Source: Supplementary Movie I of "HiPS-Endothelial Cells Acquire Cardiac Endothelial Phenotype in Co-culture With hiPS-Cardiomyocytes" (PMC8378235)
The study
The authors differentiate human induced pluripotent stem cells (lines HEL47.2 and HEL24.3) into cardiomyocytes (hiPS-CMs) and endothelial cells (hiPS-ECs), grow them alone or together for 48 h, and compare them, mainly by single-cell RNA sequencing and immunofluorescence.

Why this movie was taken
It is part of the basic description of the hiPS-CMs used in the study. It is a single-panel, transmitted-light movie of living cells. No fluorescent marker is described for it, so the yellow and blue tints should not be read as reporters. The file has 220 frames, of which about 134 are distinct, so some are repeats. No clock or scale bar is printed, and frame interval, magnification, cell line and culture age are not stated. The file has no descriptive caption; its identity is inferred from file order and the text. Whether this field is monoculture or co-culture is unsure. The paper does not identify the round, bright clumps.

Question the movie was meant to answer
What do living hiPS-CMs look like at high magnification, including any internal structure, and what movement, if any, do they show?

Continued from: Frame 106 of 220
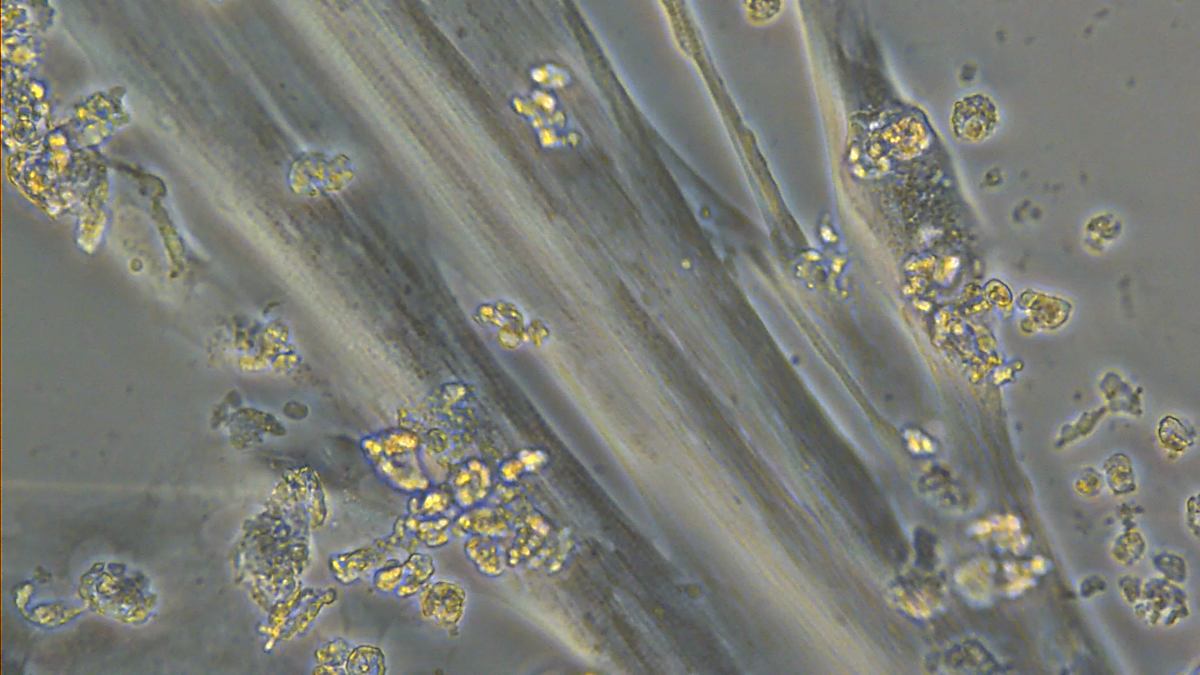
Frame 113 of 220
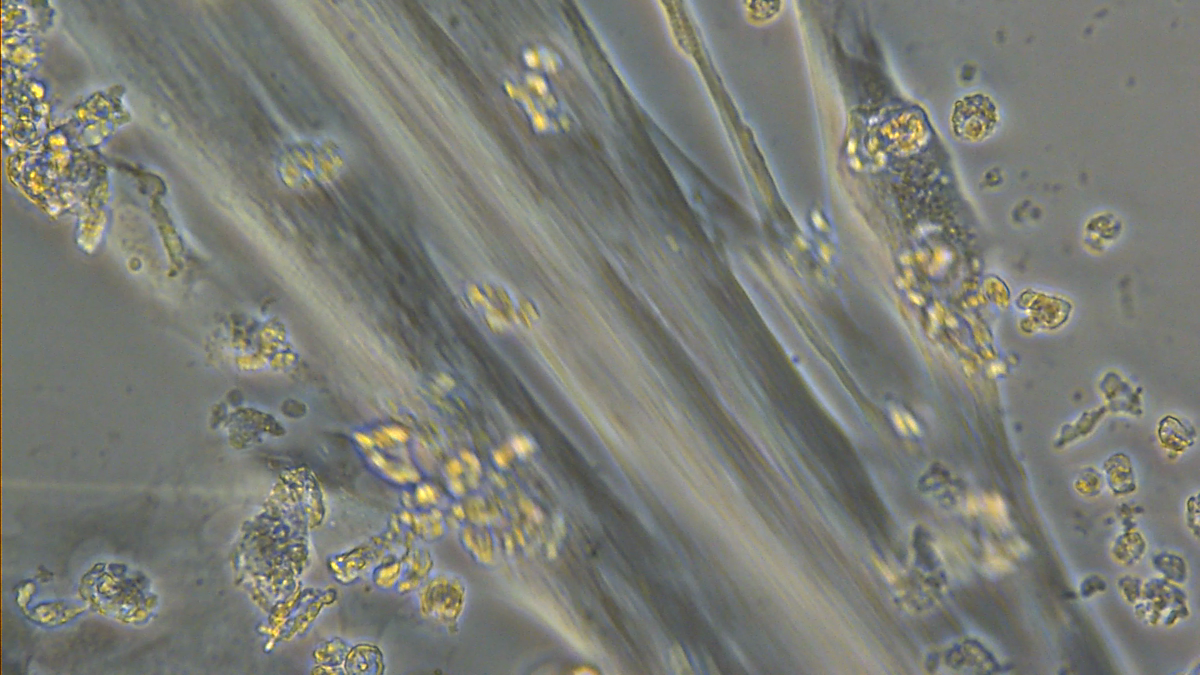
The cardiomyocytes begin the return stroke of their second beat, so active force in the cells that pulled outward is probably now falling. Attached clumps have come back about a quarter of their outward shift by frames 110-111 and more than half by frame 113, where they are streaked along the fibres. Again they travel farther toward the end where the outward stroke was largest, as expected if stretch is being released from strong shortening outside the field. The streaks also hide the cross-bands, so sarcomere length cannot be read.

The first beat went through the same positions at the same delays, about ten frames from outward sliding to fast return. Frames 106-109 repeat one picture, so they do not show a hold at the turning point. Such reproducibility suggests a stereotyped twitch, timed in cardiac muscle generally by calcium release and reuptake and by cross-bridge detachment. Calcium is not recorded.

Dark debris near the far end of the thin process barely moves while clumps next to it slide past, so it is probably not anchored to the moving cells. The process is still largely straight, and the cells are still outward of rest.

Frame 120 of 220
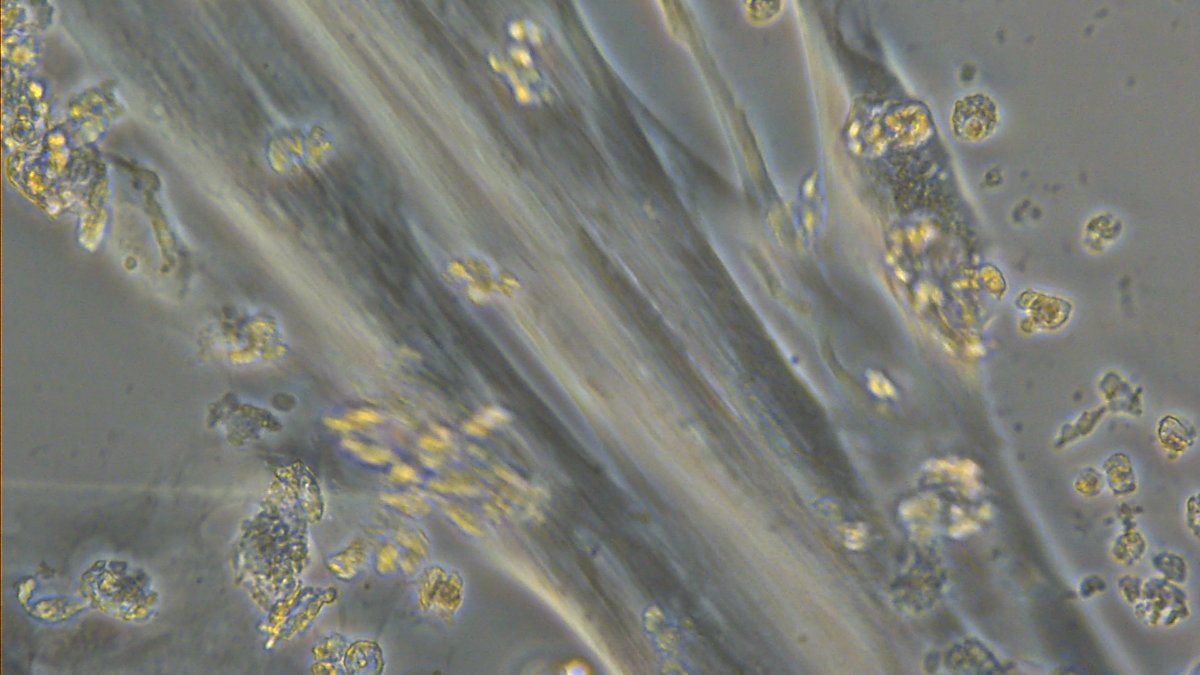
The cardiomyocytes carry the return stroke of their second beat through and past their resting position. Attached clumps reach rest at about frames 116-117, and by frame 120 they lie two to four cross-band spacings behind it, farthest toward the end where the outward stroke was largest. The same overshoot at the same delay was seen at frame 52, so it belongs to each beat and is not an accident. It again suggests active shortening, by these sarcomeres or by cells toward the opposite end, since elastic recoil alone should not carry a heavily damped bundle this far past rest.

The thin process, still fairly straight at 117, is bent by 120 as the clump at its far end is carried back, so it again goes slack like a passive tether.

By frame 120 several clumps on one side of the bundle are sharp, while the large cluster along the opposite edge is streaked. It was also still outward of rest at frame 116, when most others had already reached it. Frame 52 looked the same, so neighbouring cells probably differ lastingly, perhaps in attachment, load or calcium removal, though a loosely held cluster could also lag the cell beneath it.

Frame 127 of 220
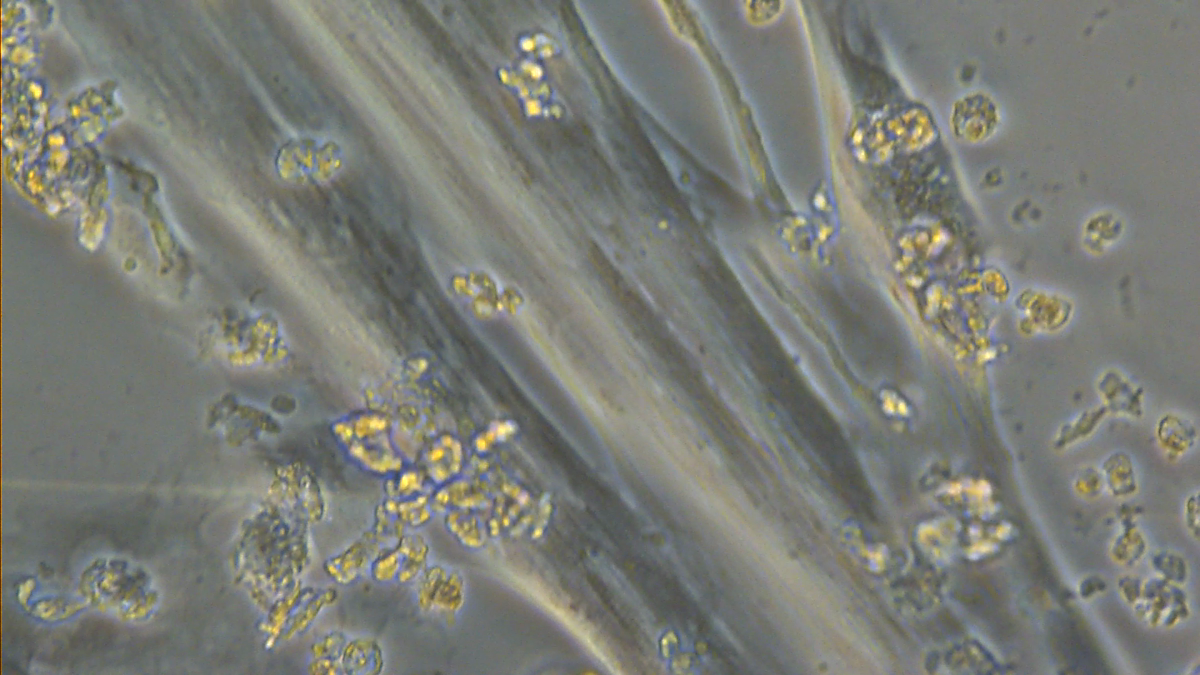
The cardiomyocytes lengthen again and come back to rest, closing the second beat as they closed the first. Attached clumps are about halfway home at frames 123-125 and by frame 127 lie within about half a cross-band spacing of where they were before the beat, while loose debris stays put. The frames at 123-125 are soft across the whole field, debris included, so their blur adds nothing about speed, but the clumps have clearly moved. The thin process, kinked at 123-125, is back to its nearly straight resting shape.

The cycle of outward stretch, backward overshoot and re-lengthening has now run twice in the same order and with the same delays. A stray extra contraction would hardly repeat so exactly, so one activation per beat with unequal segments shortening in turn is more likely. The final outward movement is then the release of the backward pull, with titin, the cytoskeleton and stretched neighbours re-extending the sarcomeres. A second activation inside each beat cannot be excluded without voltage or calcium recording.

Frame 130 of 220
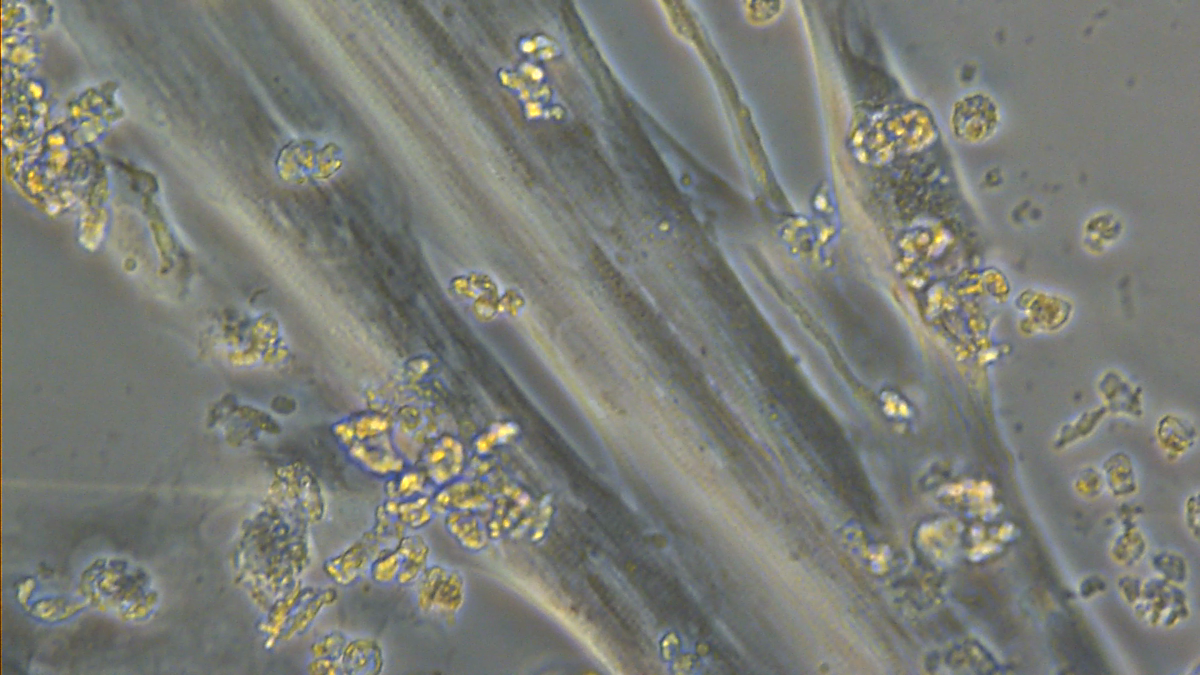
The cardiomyocytes have come almost to a stop and are settling into diastole after their second beat. Clumps riding on the bundle creep outward by a last fraction of a cross-band spacing between frames 127 and 130, which leaves nearly all of them almost exactly where they lay before the beat. The thin process keeps its nearly straight course. Fast return has thus given way to a slow tail, as after the first beat.

By frame 130 fine cross-bands are visible again in register across the central cells, which shows that the sarcomere lattice has come through another cycle intact. Their return fits myofibrils now slow enough not to smear, although image compression may also have hidden them until this frame, so their reappearance does not time the stop.

Because the cells have regained their earlier resting position, the last outward shift was most likely release of the backward pull and not a new contraction.

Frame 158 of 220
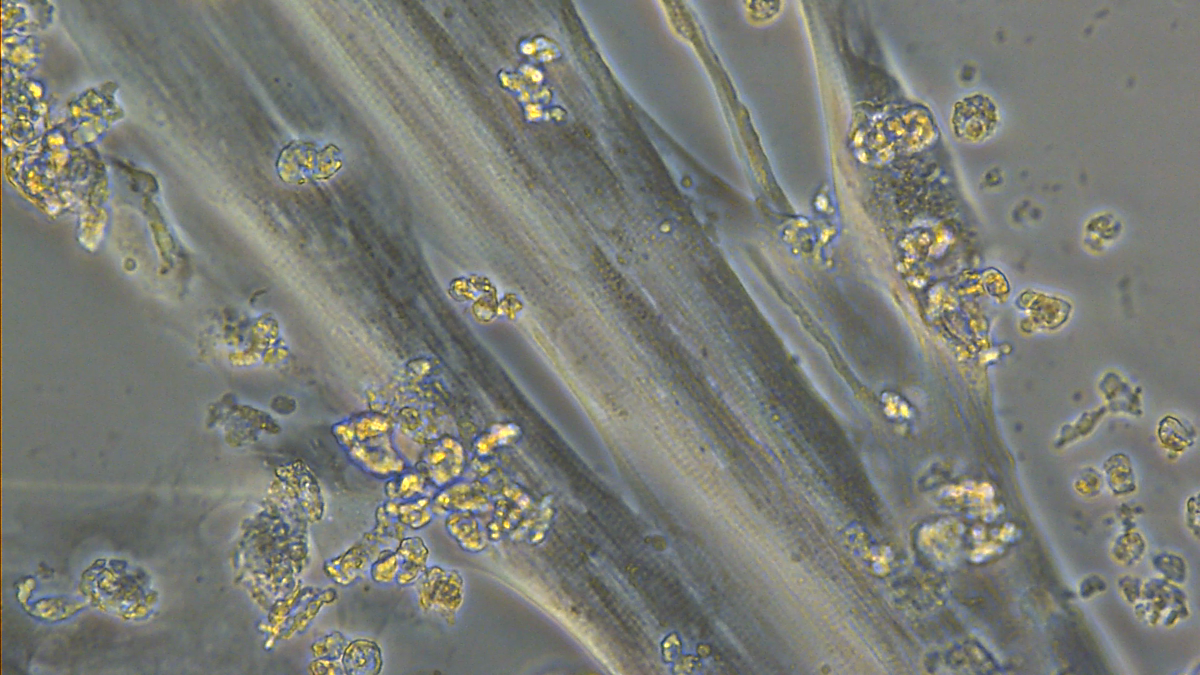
The cardiomyocytes stay at rest in diastole. After frame 130 attached clumps make one last tiny outward creep, finished by about frame 147, and then keep their places through 158, while the thin process keeps its shape. All but one lie where they did before the beat. The exception has again settled slightly behind its previous place and is probably only loosely attached, so it is no guide to the cells beneath it.

Fine cross-bands are now clear in several neighbouring cells, still in register and with the same spacing as in the earlier rests, though less compression blur may help. The backward overshoot of the last beat therefore left no lasting change in sarcomere length, and the lattice returns to the same passive set point each time. In cardiac muscle generally, titin and the cytoskeleton define that resting length once calcium is low.

The two beat onsets lay roughly 68 frames apart, so continued quiet here fits a repeating rhythm, with repeated frames making the interval approximate.

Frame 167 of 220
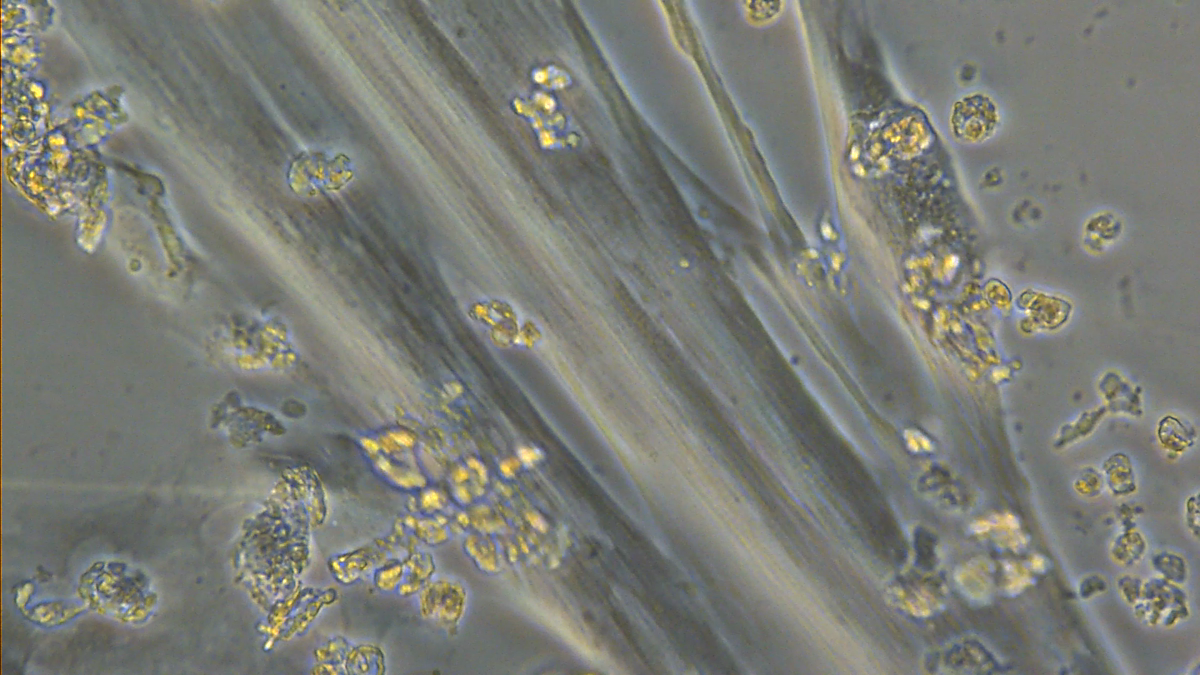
The cardiomyocytes start a third beat, which fits a repeating rhythm. They rest through frame 163. At frame 164 the clumps still lie essentially at rest but carry a faint ghost along the fibres, so the stroke begins during that exposure. By frame 167 they lie far outward, most displaced toward the same end as before, and the thin process is drawn straight while loose debris stays put.

The three onsets are about 68 and 61 frames apart, although repeated frames make this approximate. Similar intervals suggest one dominant pacemaker, probably spontaneously firing cells here or beyond the field, since no electrical pacing is described.

Clumps on neighbouring cells first ghost in the same picture, with no visible wave of activation. In hiPS-CM sheets generally, impulses travel at centimetres per second, so a field this small could be crossed between pictures. Passive pulling would look equally simultaneous, so local activation remains unproven. Some clumps are still soft at frame 167, and the hidden cross-bands prevent any reading of sarcomere length.

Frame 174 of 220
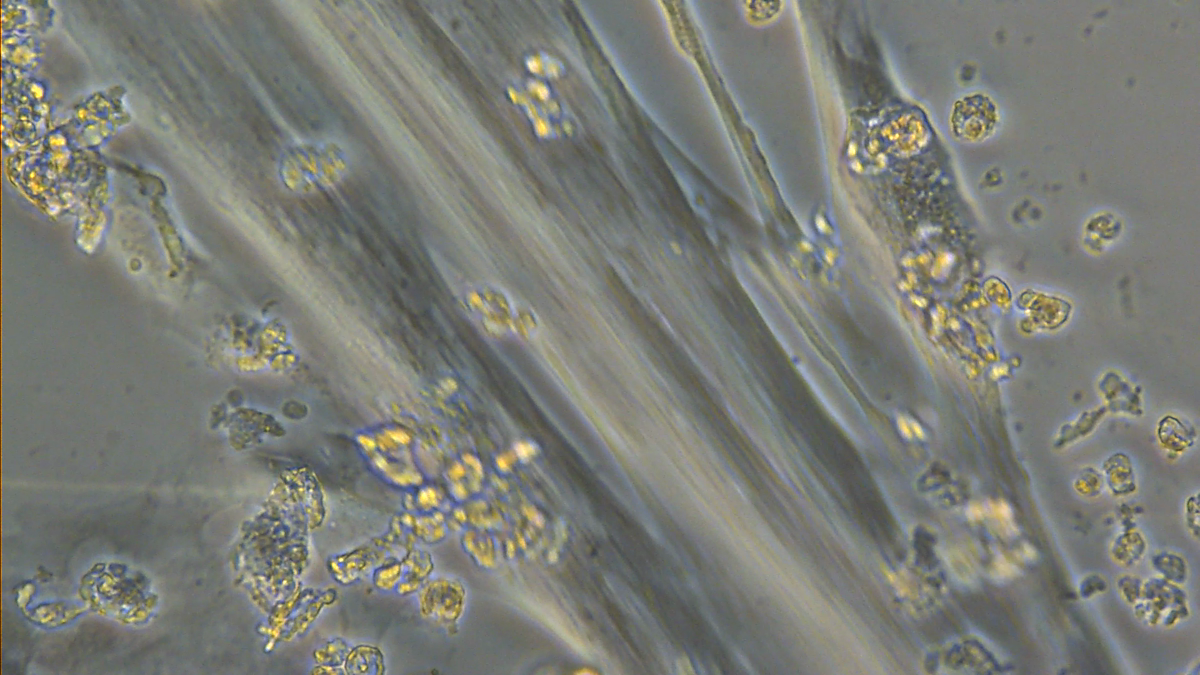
The cardiomyocytes pass through the turning point of their third beat and begin the backward stroke. Frames 167-170 repeat one picture. By 171-172 most attached clumps have come back by less than half a cross-band spacing, and by frame 174 they are nearly halfway back and streaked along the fibres. The small clump at the end of the thin process slides past dark debris that stays put, so the tissue is moving, not the stage.

The large cluster along one edge is still edging outward at 171-172 while its neighbours already return, so that edge turns slightly later. This is the same lag seen in the earlier beats, and cells there may be loaded, attached or relaxing differently.

In all three beats, about ten frames separate the fast outward movement from the fast return, although the beat intervals were roughly 68 and 61 frames. In cardiac muscle generally, twitch timing depends on action potential duration, calcium handling and cross-bridge kinetics, while beat interval is set by the pacemaker, so a steady twitch under a slightly varying rhythm is plausible.

Falling force probably starts the return, with later contraction of other cells as a possible second cause.

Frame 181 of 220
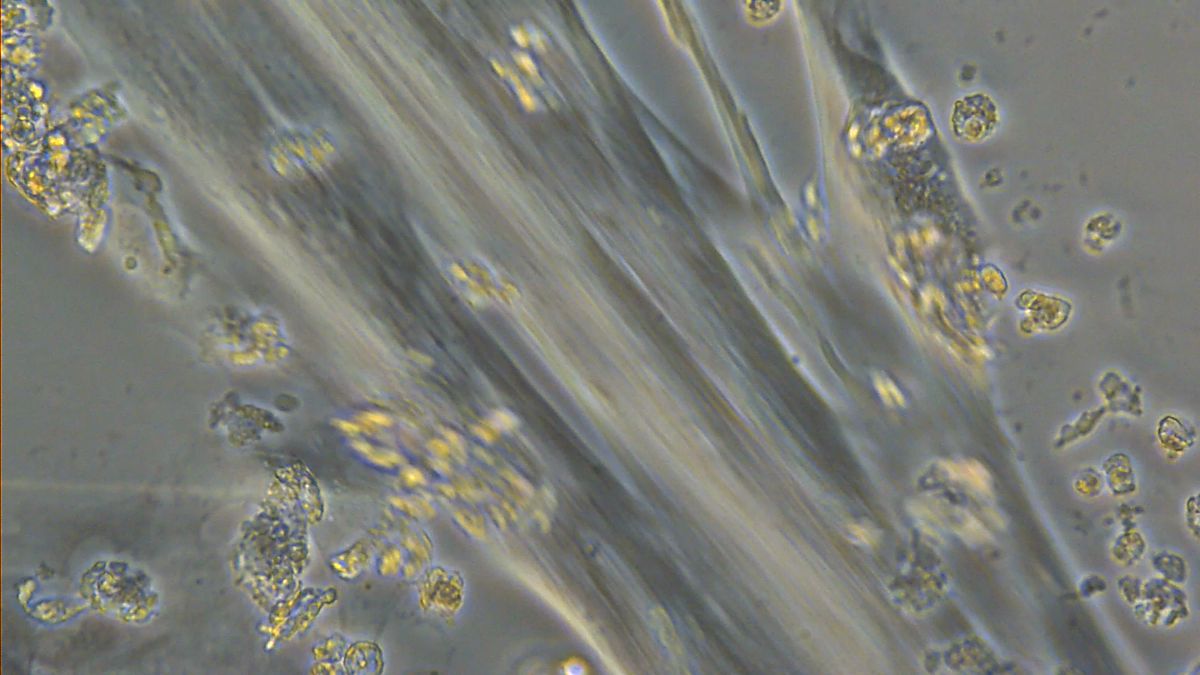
The cardiomyocytes drive the backward stroke of their third beat through rest and out the other side, and the visible segment is shortening along its fibres. Most attached clumps are near their resting position at frame 177 and lie behind it by frame 181 (178-180 repeat 177), with larger shifts near the end where the outward stroke was greatest, so clumps along the bundle draw closer together. One large clump passes across dark debris that stays put, and most clumps on the bundle are still streaked, so these cells have not come to rest. The large cluster along one edge again trails, having gone only slightly past rest by 181.

A pull from cells beyond the opposite end would move the clumps nearest them most and stretch this segment, so it cannot be the whole cause. The larger shift at the other end shows local shortening. Elastic recoil explains the part of it that undoes the earlier stretch; going past rest probably needs delayed active contraction of these sarcomeres, perhaps helped by neighbours. The thin process bends again and is partly smeared, as expected of a slackening tether.

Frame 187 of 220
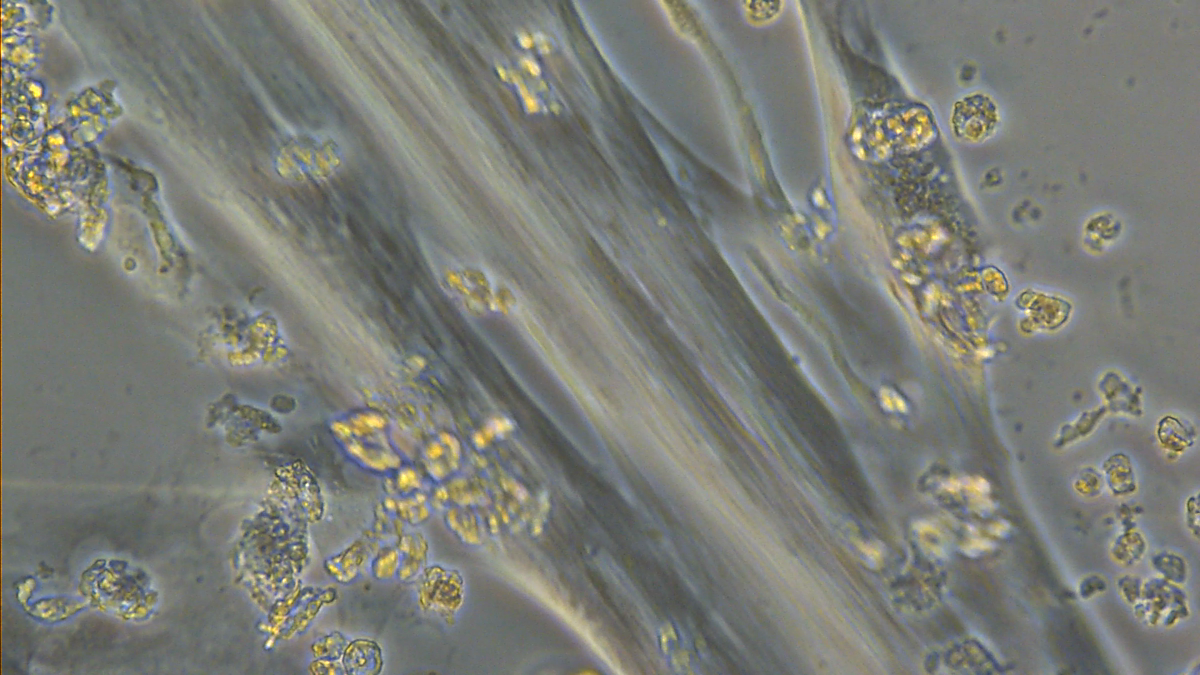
The cardiomyocytes reach the far point of the backward stroke and then lengthen again, so the third beat follows the same out-back-out cycle as the first two. Attached clumps travel about one to two cross-band spacings further back between frames 181 and 184, where most are sharp and lie roughly two to four spacings behind rest. By 187 they have recovered about three quarters of that, while loose debris stays put. The segment itself is then slightly shorter than at rest, by roughly 1-4% in different cells. The thin process follows: most kinked at 184, when its attachments are probably closest together, and straighter by 187.

Reversal comes about 20 frames after onset in each beat, which makes a stray second activation unlikely. A mechanical tug-of-war fits better: stronger segments shorten first and stretch weaker ones, which shorten once the stronger ones relax. In hiPS-CMs on stiff substrates, individual sarcomeres compete in this way and some are pulled well beyond their resting length, but which ones yield is largely random (PMC13574337). Here whole segments repeat the same sequence, which suggests a lasting difference along the bundle. These cells are now yielding as cross-bridge force falls and elastic recoil re-extends them.

